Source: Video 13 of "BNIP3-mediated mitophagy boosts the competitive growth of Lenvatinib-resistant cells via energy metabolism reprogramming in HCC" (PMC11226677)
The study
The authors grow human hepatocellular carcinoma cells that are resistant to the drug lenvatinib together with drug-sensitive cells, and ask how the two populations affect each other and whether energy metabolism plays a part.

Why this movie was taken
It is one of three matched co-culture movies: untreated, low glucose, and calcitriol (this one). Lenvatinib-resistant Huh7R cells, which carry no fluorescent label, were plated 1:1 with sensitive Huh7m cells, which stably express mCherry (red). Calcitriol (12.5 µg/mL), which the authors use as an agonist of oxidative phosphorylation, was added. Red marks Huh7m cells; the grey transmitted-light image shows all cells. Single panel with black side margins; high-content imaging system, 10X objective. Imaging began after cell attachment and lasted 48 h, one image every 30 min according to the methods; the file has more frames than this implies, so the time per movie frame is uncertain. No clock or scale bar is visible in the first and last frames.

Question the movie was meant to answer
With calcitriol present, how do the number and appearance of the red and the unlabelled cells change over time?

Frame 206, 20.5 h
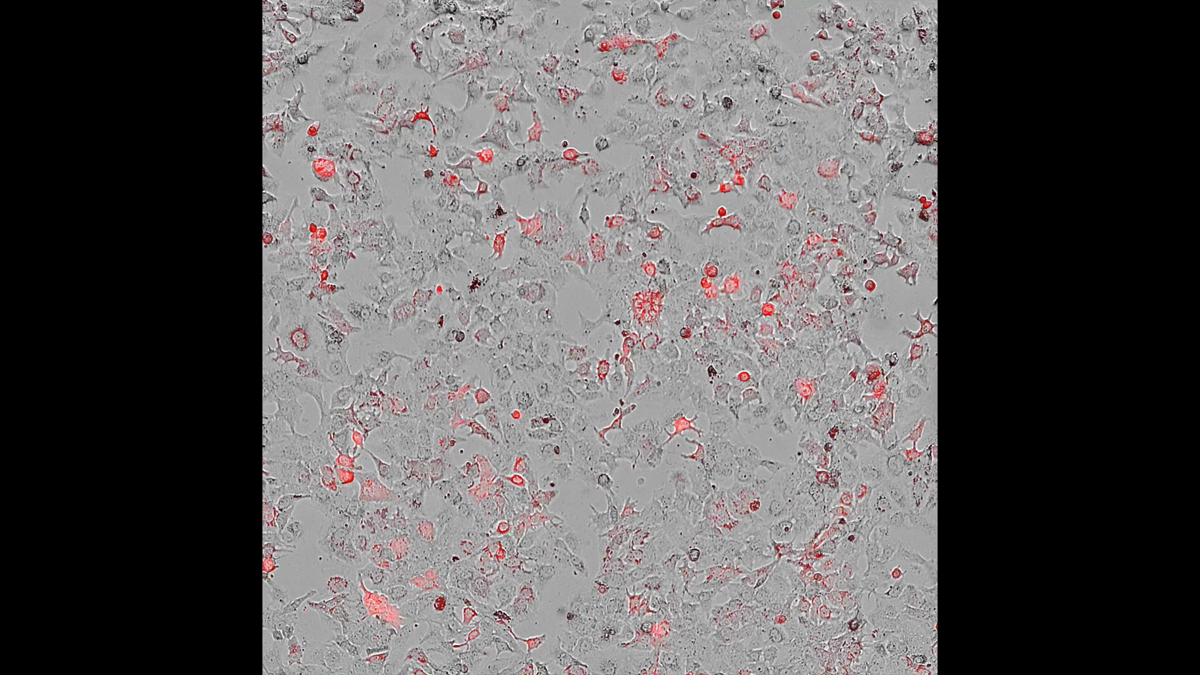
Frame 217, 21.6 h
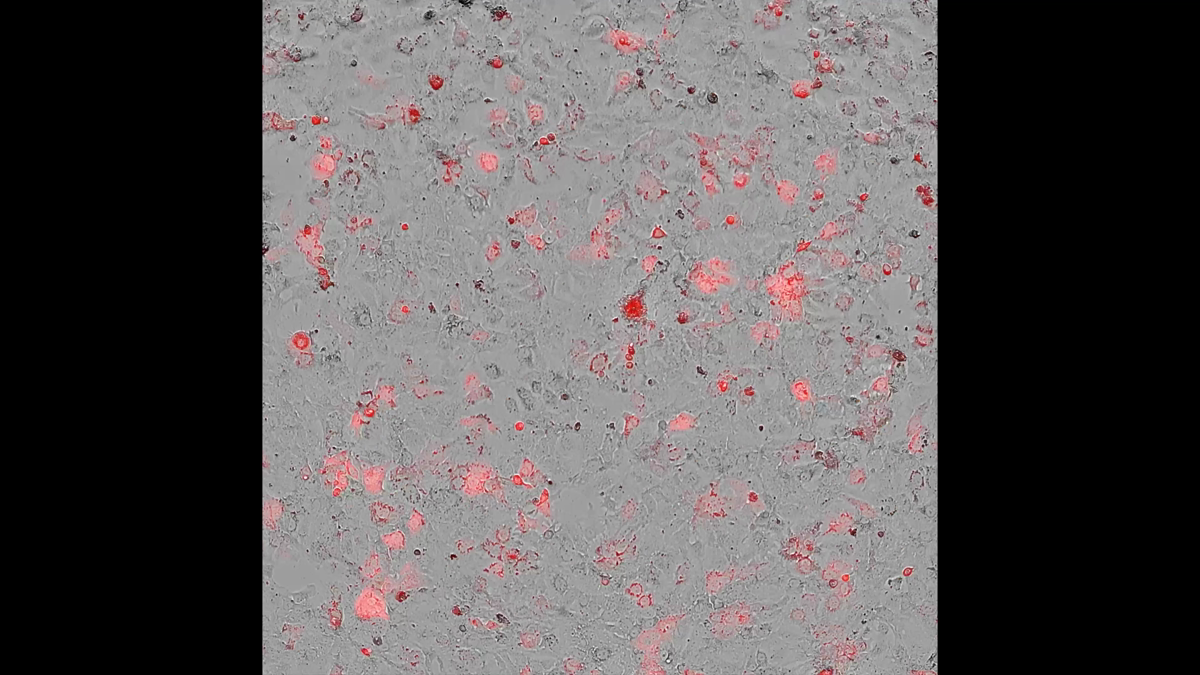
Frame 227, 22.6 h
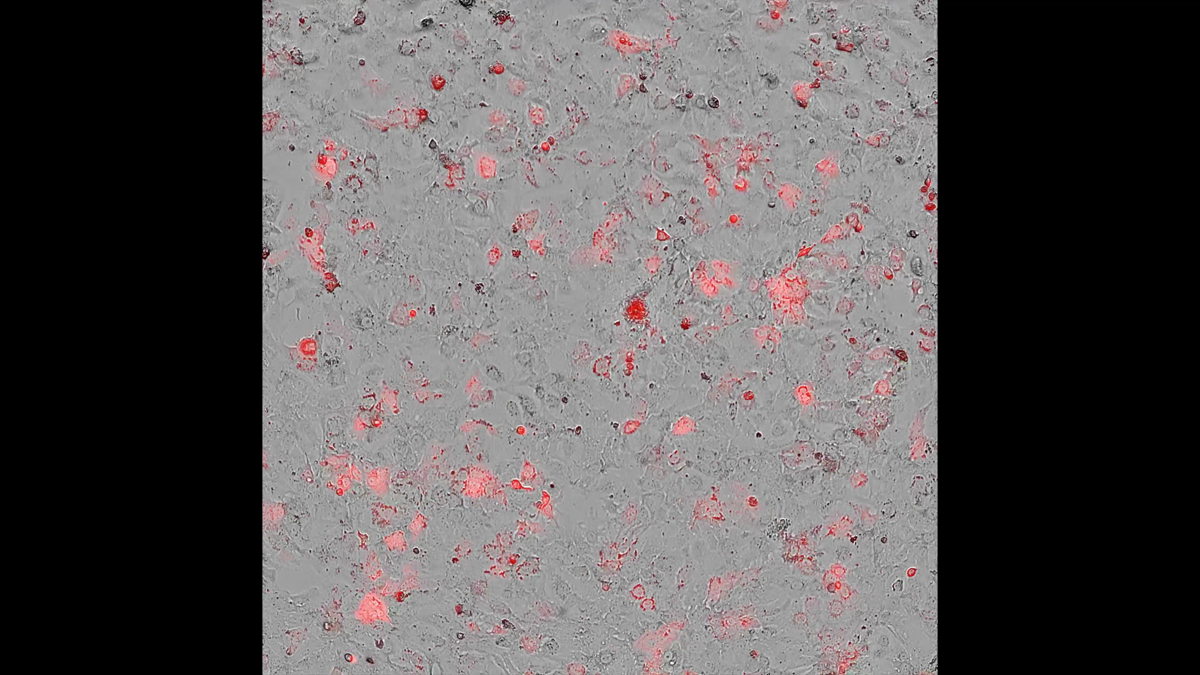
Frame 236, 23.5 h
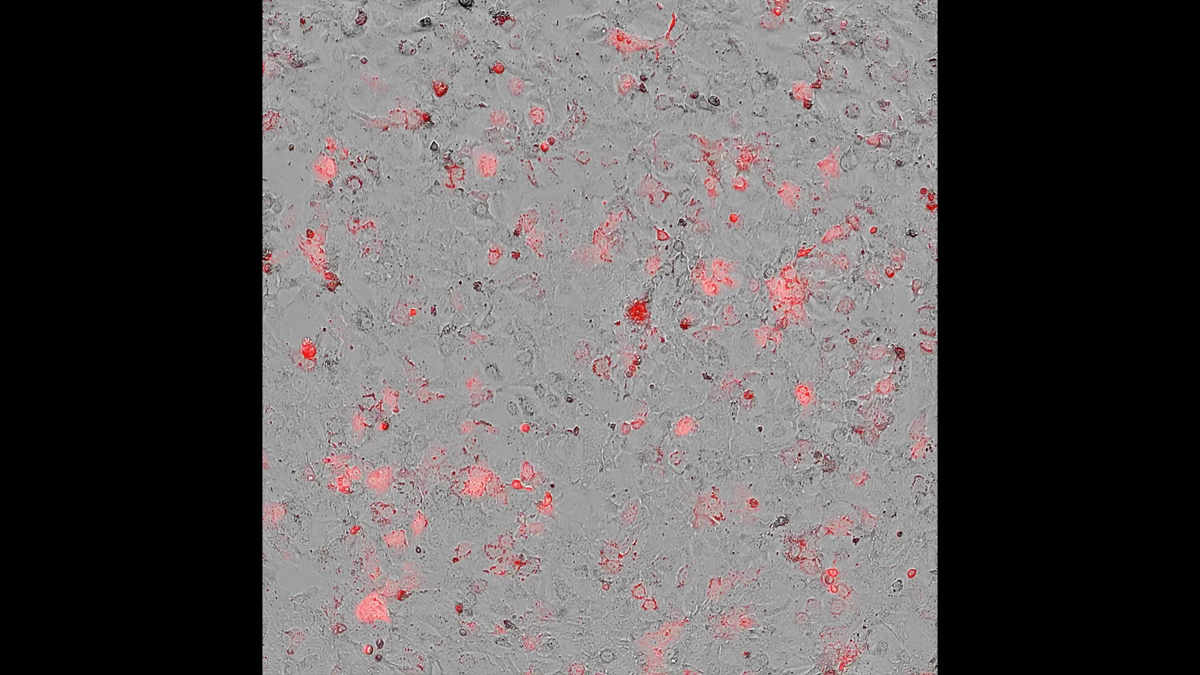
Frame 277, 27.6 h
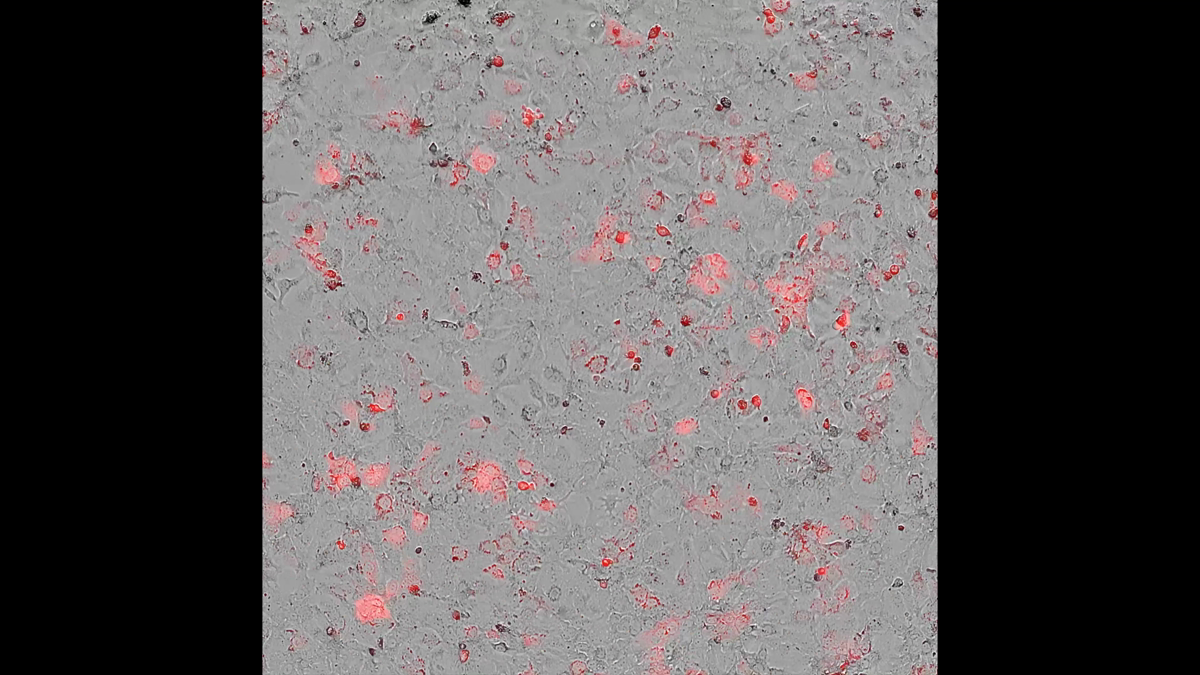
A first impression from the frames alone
Cells with mCherry mainly in puncta around a pale nucleus become common: lysosomal mCherry in Huh7m cells or uptake of Huh7m material by Huh7R cells. From about 17-20 h, and clearly after 21.6 h, some cells show a ring or cloud of small mCherry-positive grains with little diffuse signal, while others keep smooth mCherry. mCherry resists lysosomal acid and proteases, so grains can mark autophagy of a cell's own cytosol. Dying Huh7m cells release labelled pieces in the same regions, so living neighbours, including unlabelled Huh7R cells, could also be engulfing them. My guess is that both happen. Uptake would mean that labelled area is not a clean count of Huh7m cells, and that one population may feed on the other. Dark granules lying over dim diffuse mCherry could mimic the pattern.

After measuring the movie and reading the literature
Red grains sit on dark granules, without increasing
The red grains in these liver cancer cells nearly all sit on dark granules from the ordinary light image and do not become more frequent with time, so the merged movie cannot show that cells digest red protein or eat their neighbours.

First, what is missing: no raw mCherry channel, no Huh7R label and no lysosome marker. The merged movie therefore cannot decide whether red grains are digested mCherry or swallowed neighbours.

Cells with red grains around a pale nucleus are real features of the picture, but they are present by frame 60 and do not become common. Grain density in dimly red areas is 13.8-15.6 per 1000 blocks before frame 217 and 14.0-14.6 after. The apparent change at 21.6 h is one cut. The same contrast break occurs at that point in the untreated and low-glucose movies and near frame 224 in two others, so it is a change in acquisition.

Most grains coincide with dark transmitted-light granules: 460/478 at frame 314 and 480/502 at frame 464, against about 24% of positions. I checked whether this could be forced by the merge. If red had replaced grey, true puncta would be miscalled in 148 of 148 cases, but in this movie after the break grey stays near 156 where replacement predicts 117-133. The coincidence is therefore informative there. It is not informative in Huh7m alone or at 20X, where grey does fall with red, and I withdraw those as support. Colour is also stored at half resolution, too coarse for single lysosomes.

Smooth red laid over unlabelled granular areas makes similar grains. Quantitatively, smooth red gives 3.6-8.6 spots per 1000 under one plausible merge and 21-26 under another, against 14.0-15.6 seen here. The display effect is the likeliest main cause (about 60%), but it may account for only half. Dark granules that truly hold mCherry would look the same, and my detector misses faint puncta.

Two results speak for uptake. Spots away from dark granules rise at the break more in calcitriol and untreated co-cultures than in Huh7m alone, though the timing and the smooth-looking examples argue against reading this as biology. More striking, the paper's own supplementary Fig 3O has a separate mCherry inset in which one mCherry-poor cell, at 24 h in untreated co-culture, has perinuclear red puncta. It is clear in 1 of 4 images and faint in another; autofluorescence is not excluded, and the legend does not mention it.

Engulfment by cancer cells, entosis in Huh7 and lysosomal persistence of mCherry are known. The movie itself adds no evidence beyond a warning against measuring grain in merged images. The raw channel and a labelled Huh7R line would settle the matter.

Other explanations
(a) mCherry in Huh7m lysosomes (autophagy) as main cause, about 15%. FOR: mCherry fluorescence persists in lysosomes; dark granules could be lysosomes; screen merge leaves half the spots unexplained. AGAINST: no rise; 63X mCherry looks diffuse in the red cells shown.
(b) Uptake of Huh7m material by Huh7R as main cause, about 10%. FOR: S3O at 24 h, untreated co-culture, shows perinuclear red puncta in a mCherry-poor cell beside a diffuse red cell (1 clear, 1 faint at 36 h, of 4 images); non-dark spots rise at the break more in calcitriol (0.16->0.57) and untreated (0.21->0.56) than low glucose (0.15->0.26) or Huh7m alone (0.12->0.23). AGAINST: similar grain density in Huh7m alone, though its merge differs; rise coincides with the break; most of 24 galleried spots are smooth dim cells; no uptake event identified; autofluorescence or dye spill could make the S3O puncta.
(c) Red debris on top of cells or autofluorescent granules as main cause, about 15%; some larger dark-red bodies are surely debris; not separable here.

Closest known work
Nearest: PMC9632905 (opened in part): chemotherapy-induced senescent cancer cells engulf and digest mCherry-labelled neighbours; same idea of eating red neighbours, but two-colour confocal and whole-cell uptake in MCF-7. PMC10787830 (opened in part): entosis in Huh7 and other liver cancer lines under starvation or detachment, two-colour co-culture in Hep3B; no change with sorafenib. PMC3931630 (opened in part): mCherry persists in lysosomes, a known tag behaviour. Source PMC11226677 (opened in part). Left as new, if real: small mCherry puncta in live lenvatinib-resistant neighbours; not shown by this movie.

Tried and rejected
Local residual of red on grey: dropped, it could not tell simulated puncta from smooth red. Threshold 25: recovered 0-81/150 depending on size and brightness, mostly none, replaced by 9. Additive merge: rejected by slopes at f62 only, as that run stopped on an error. 'Overlay explains all grains': withdrawn, since smooth red under screen gives half or less. On-dark counts at 20X and in Huh7m alone, and smoothness of recovered 20X red: withdrawn as evidence because grey falls with red there. Excess of non-dark spots as uptake: not kept, confounded by the break.

